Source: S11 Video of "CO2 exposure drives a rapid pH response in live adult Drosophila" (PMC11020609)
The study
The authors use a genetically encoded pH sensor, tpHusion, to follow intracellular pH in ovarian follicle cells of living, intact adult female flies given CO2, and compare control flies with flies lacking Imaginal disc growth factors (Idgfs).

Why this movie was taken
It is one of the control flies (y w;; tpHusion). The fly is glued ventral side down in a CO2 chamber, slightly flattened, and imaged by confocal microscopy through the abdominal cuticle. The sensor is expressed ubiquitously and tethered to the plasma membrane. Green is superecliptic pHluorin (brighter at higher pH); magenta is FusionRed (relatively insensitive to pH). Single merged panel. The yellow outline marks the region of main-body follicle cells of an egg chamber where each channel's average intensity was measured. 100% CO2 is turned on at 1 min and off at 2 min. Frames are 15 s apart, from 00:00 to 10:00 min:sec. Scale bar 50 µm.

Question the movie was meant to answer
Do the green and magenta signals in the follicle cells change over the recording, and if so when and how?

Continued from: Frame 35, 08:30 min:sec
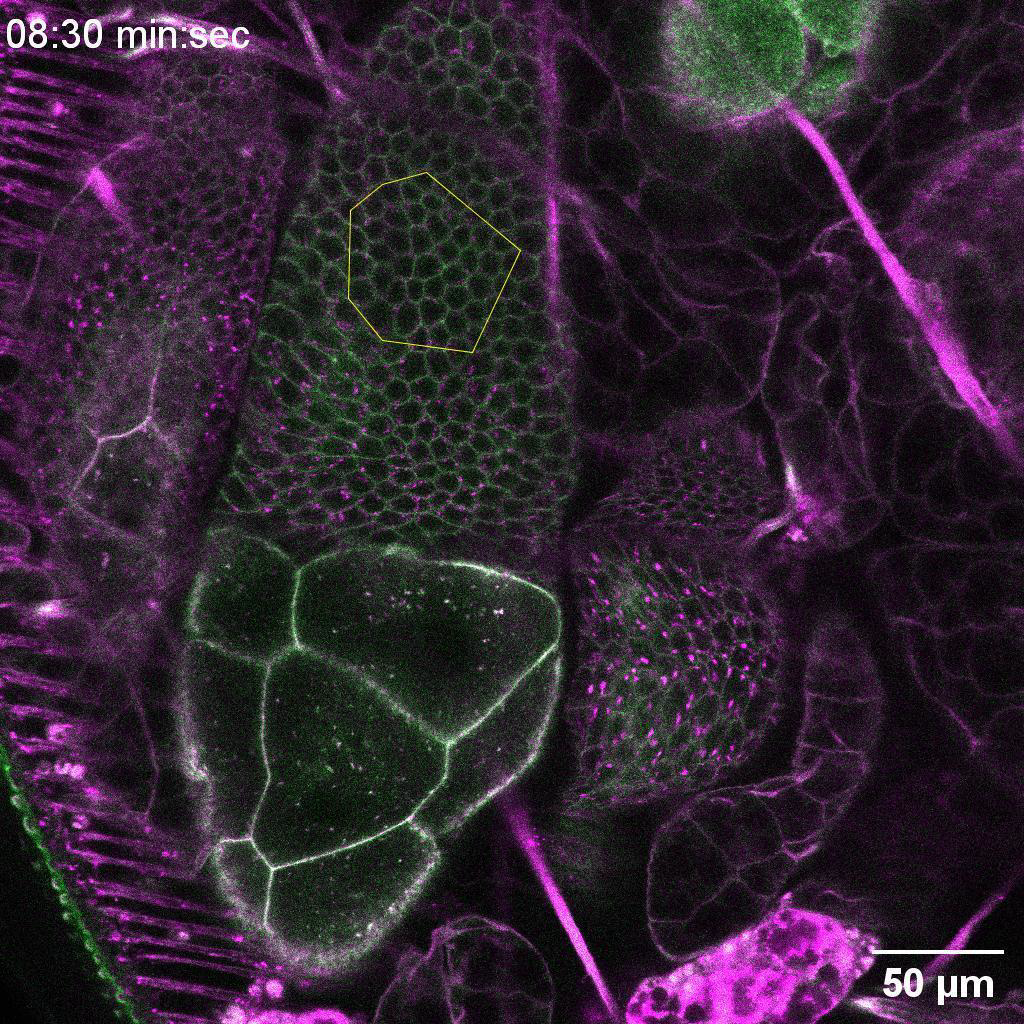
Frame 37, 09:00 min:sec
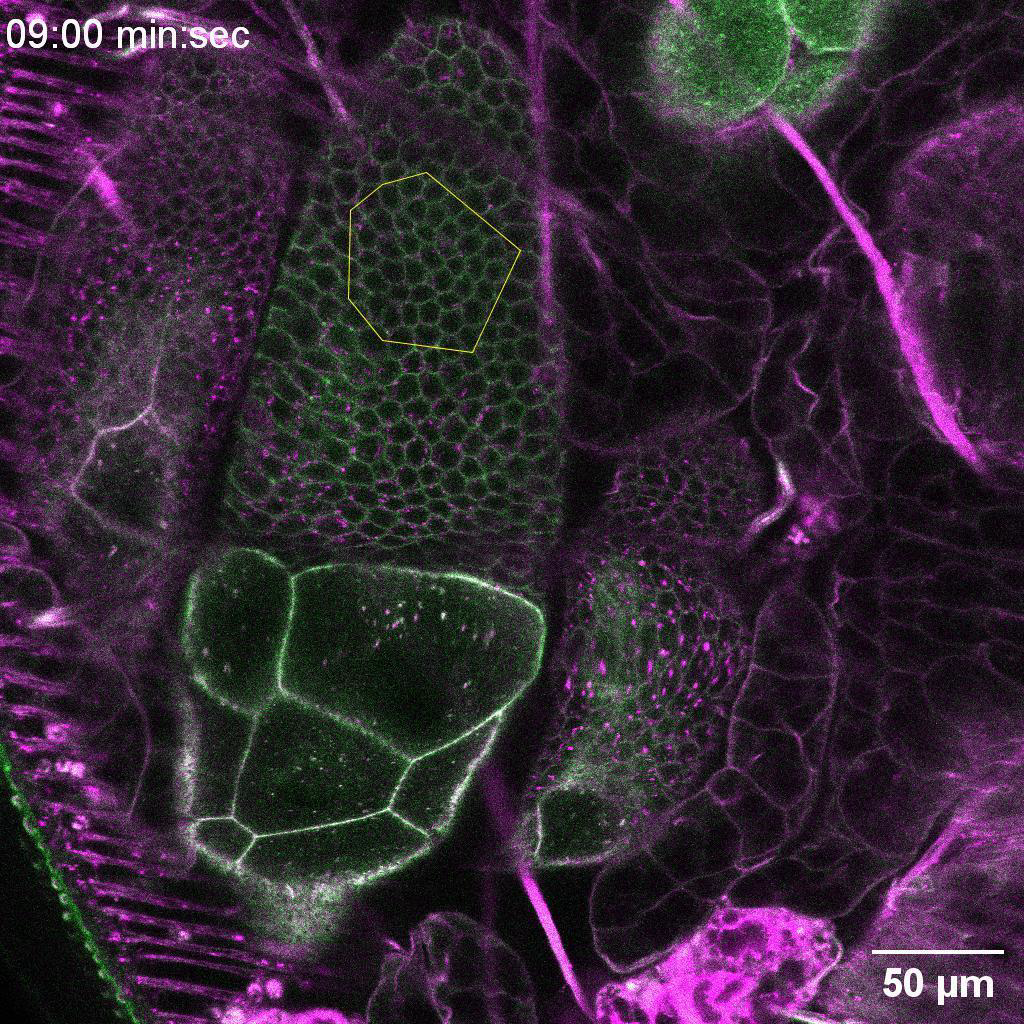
The measured egg chamber itself now moves fast along its length, and its pHluorin rises above the pre-gas level. At 08:45 a band of follicle cells in and around the outline looks stretched along the chamber's long axis, while those nearer the nurse cells look crowded; by 09:00 they are rounded again. A sharply bounded stretched band beside a crowded one is what fast movement makes during a line-by-line scan, so real cell strain need not be large. The chamber's margins are also drawn in near the outline, and a squeeze by its sheath could drive the movement. By 09:00 the nurse cell cluster shortens, its far end flattening and blurring out of focus.

The inner neighbouring chamber re-extends by 08:45, its germline outline back, but the presumed gut bulges in only by 09:00. That order weakens the tight gut coupling proposed at 08:30. The gut then probably pushes the presumed fat body against the chamber, closing the hemolymph-like gap.

Follicle pHluorin is now about 15% above the 00:15 to 00:45 level, and nurse cell membranes nearly 10% above, with FusionRed no brighter. pH may therefore be passing its starting point.

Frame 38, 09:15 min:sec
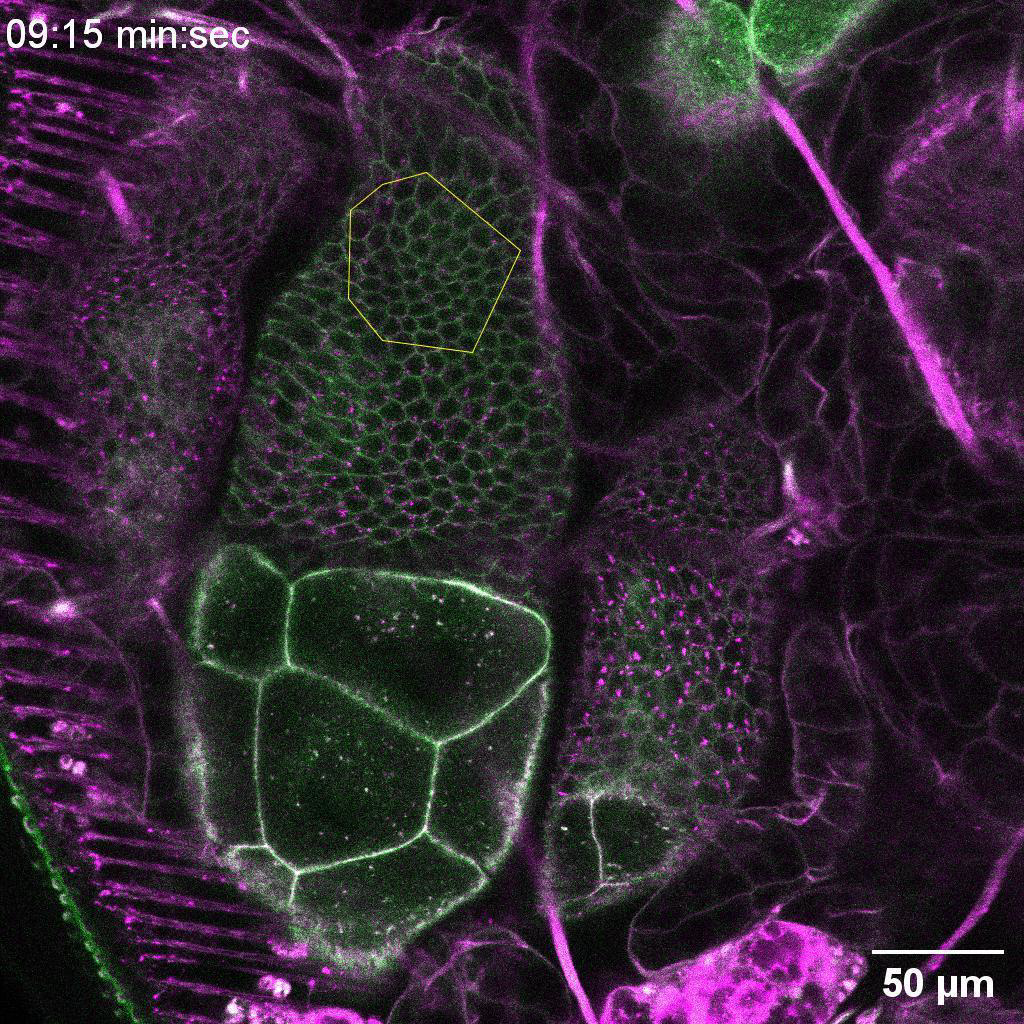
A squeeze on the measured egg chamber shows within 15 s as its nurse cells relax. The main-body epithelium is drawn in beside the outline, mainly on its body-wall side. A dark, probably hemolymph-filled gap opens there, so the neighbouring chamber is not pressing directly; tightening of the measured chamber's own ring muscle is more likely. The nurse cell cluster meanwhile lengthens away from the oocyte end and its central cells show larger profiles, perhaps because contraction moves along the chamber; such waves are known to run along ovarioles in either direction (PMC1526757). The body-wall-side neighbour loses its germline outline as it shifts through focus.

The presumed gut withdraws while the inner neighbouring chamber stays extended, still showing a border between two germline cells. This further weakens tight gut coupling. The presumed fat body crumples and a gap reopens, as if the gut had been holding it taut.

Follicle and nurse cell membranes keep edging up in pHluorin, now roughly 15 to 20% above the pre-gas level, with FusionRed still no brighter than it was then.

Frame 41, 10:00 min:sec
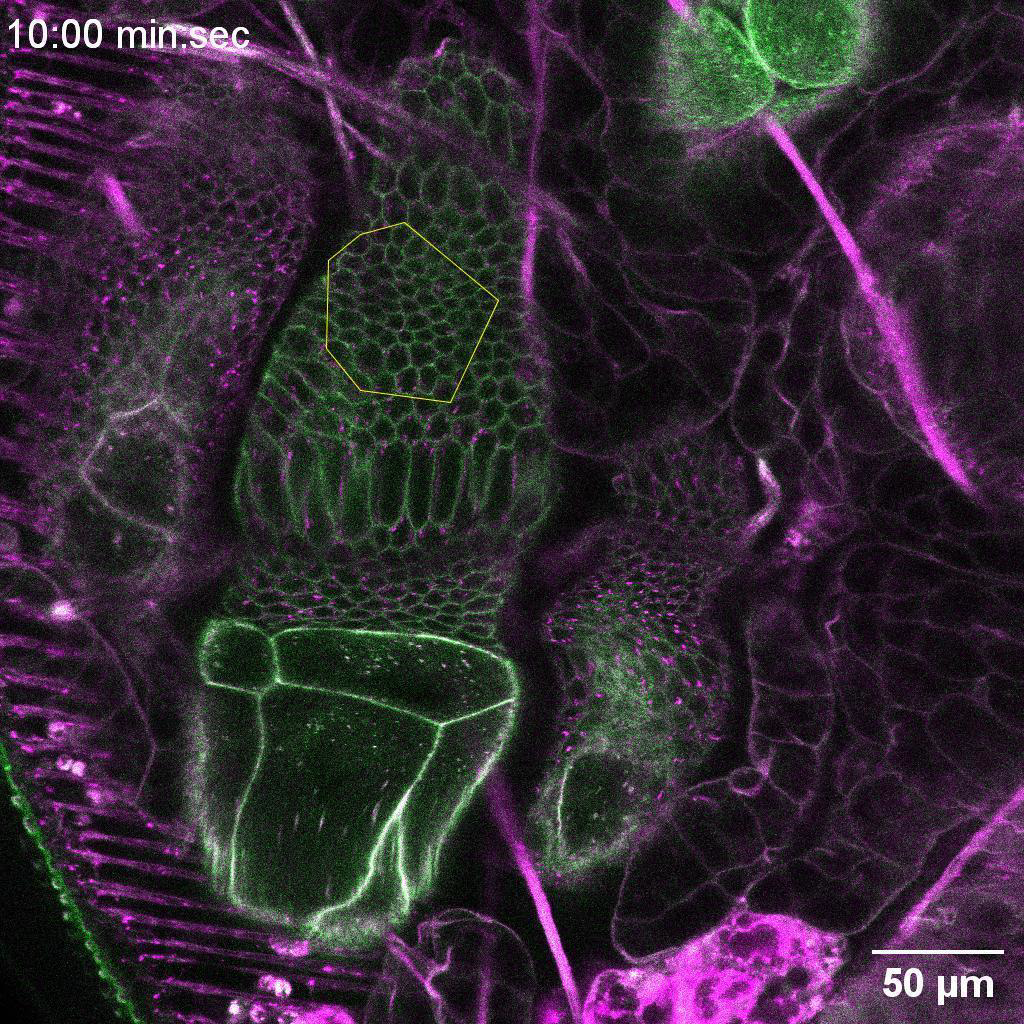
The ovary ends the recording contracting vigorously, its cells carrying more pHluorin than before the gas. At 09:30 the inner neighbouring chamber is pinched to a tight, kinked waist gathered into fine lines, and the nurse cell border beside it dents; both reopen by 09:45, fitting a sheath squeeze. The outline is redrawn at 09:45, closer to the nurse cells, so it samples partly different cells.

At 10:00 a band of follicle cells looks sharply elongated beside a flattened band, and nurse cell puncta streak lengthwise. The inner neighbour shows similar bands at the same level, so this is probably fast lengthwise ovary movement during the line-by-line scan.

Follicle pHluorin ends about a quarter above its 00:15 to 00:45 level and nurse cell membranes nearly a fifth above, while FusionRed in the follicle cells is about where it began. Overall, pHluorin fell about 80% in follicle cells within a minute of CO2, turned upward as soon as the gas stopped, regained its starting level near 08:00 and kept rising: reversible acidification with slow recovery. The final excess probably means pH somewhat above its starting point, though sampling of different cells adds uncertainty.

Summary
Follicle cells and nurse cells hold pH by buffering and by moving acid across their membranes; CO2 entering through tracheae and hemolymph probably overwhelms this by hydrating to carbonic acid. Before the gas (00:00 to 00:45), membranes carried pHluorin and FusionRed while muscle moved the egg chambers. At 01:00 pHluorin was already falling, and by 01:45 to 02:00 it was down to about a fifth of its pre-gas level in follicle cells and an eighth on nurse cell membranes. FusionRed kept more than nine tenths of its follicle cell strength, so the cells had acidified.

Recovery began as soon as the gas went off at 02:00, but slowly: follicle pHluorin was at about 30% at 03:15, 60% at 05:15, just over 80% at 06:30 and back to its starting level near 08:00. It then rose about a quarter above it by 10:00. Both tissues changed together, as expected of a body-wide CO2 load.

Movement quietened during CO2, shifted irregularly afterward, and returned as squeeze-and-release movements from 05:00. The sharp bands of stretched cells at 08:45 and 10:00 are probably scan artefacts of fast movement.

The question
Yes, the follicle cells' pHluorin signal changes. It falls from 01:00, reaches its low at 01:45 to 02:00, rises from 02:15 and is still rising slowly by 09:45. FusionRed varies by only about a tenth and ends where it began. Compare 00:45, 02:00, 05:15, 08:00 and 10:00.

The movie answers direction, timing and relative size of the signal change, but not pH units, because the sensor is uncalibrated. The final excess is too large for FusionRed bleaching, and the cuticle's green-channel signal rose only a few per cent. The outline was redrawn at 01:15 and 09:45, so it samples partly different cells. One control fly cannot show what Idgfs do.

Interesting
1. Follicle and nurse cells end with more pHluorin than they began, by about a quarter and a fifth. Acid export or bicarbonate uptake during CO2 could leave such a rebound, or pH may have started low after handling. In three other control flies of the same series pHluorin ended within about 10% of its start, so this is not a general response. The rise is fairly certain, its cause not; test with calibrated ratios, no-gas controls, longer imaging and transporter knockdown.

2. Quick contractions faded under CO2 and resumed by 05:00, while pH was still recovering. The three other control flies also quietened. The ovariole sheath has no nerve supply and contracts by itself, and no glutamate receptor was detected on the ovary's outer muscle mesh (PMC1526757). CO2, acidity or oxygen lack acting on the muscle itself is therefore likelier than a block at nerve endings. The pause is well supported, the cause not; compare pure nitrogen with CO2 plus oxygen while imaging muscle calcium.

3. Nurse cells seemed to lose pHluorin before follicle cells at 01:00, but this is probably scan order. The loss deepened smoothly through the frame, and the nurse cells were recorded later. In another control, where some nurse cells were recorded before the follicle cells, those nurse cells had lost less. A true difference in buffering needs faster imaging or a scan in the opposite direction.

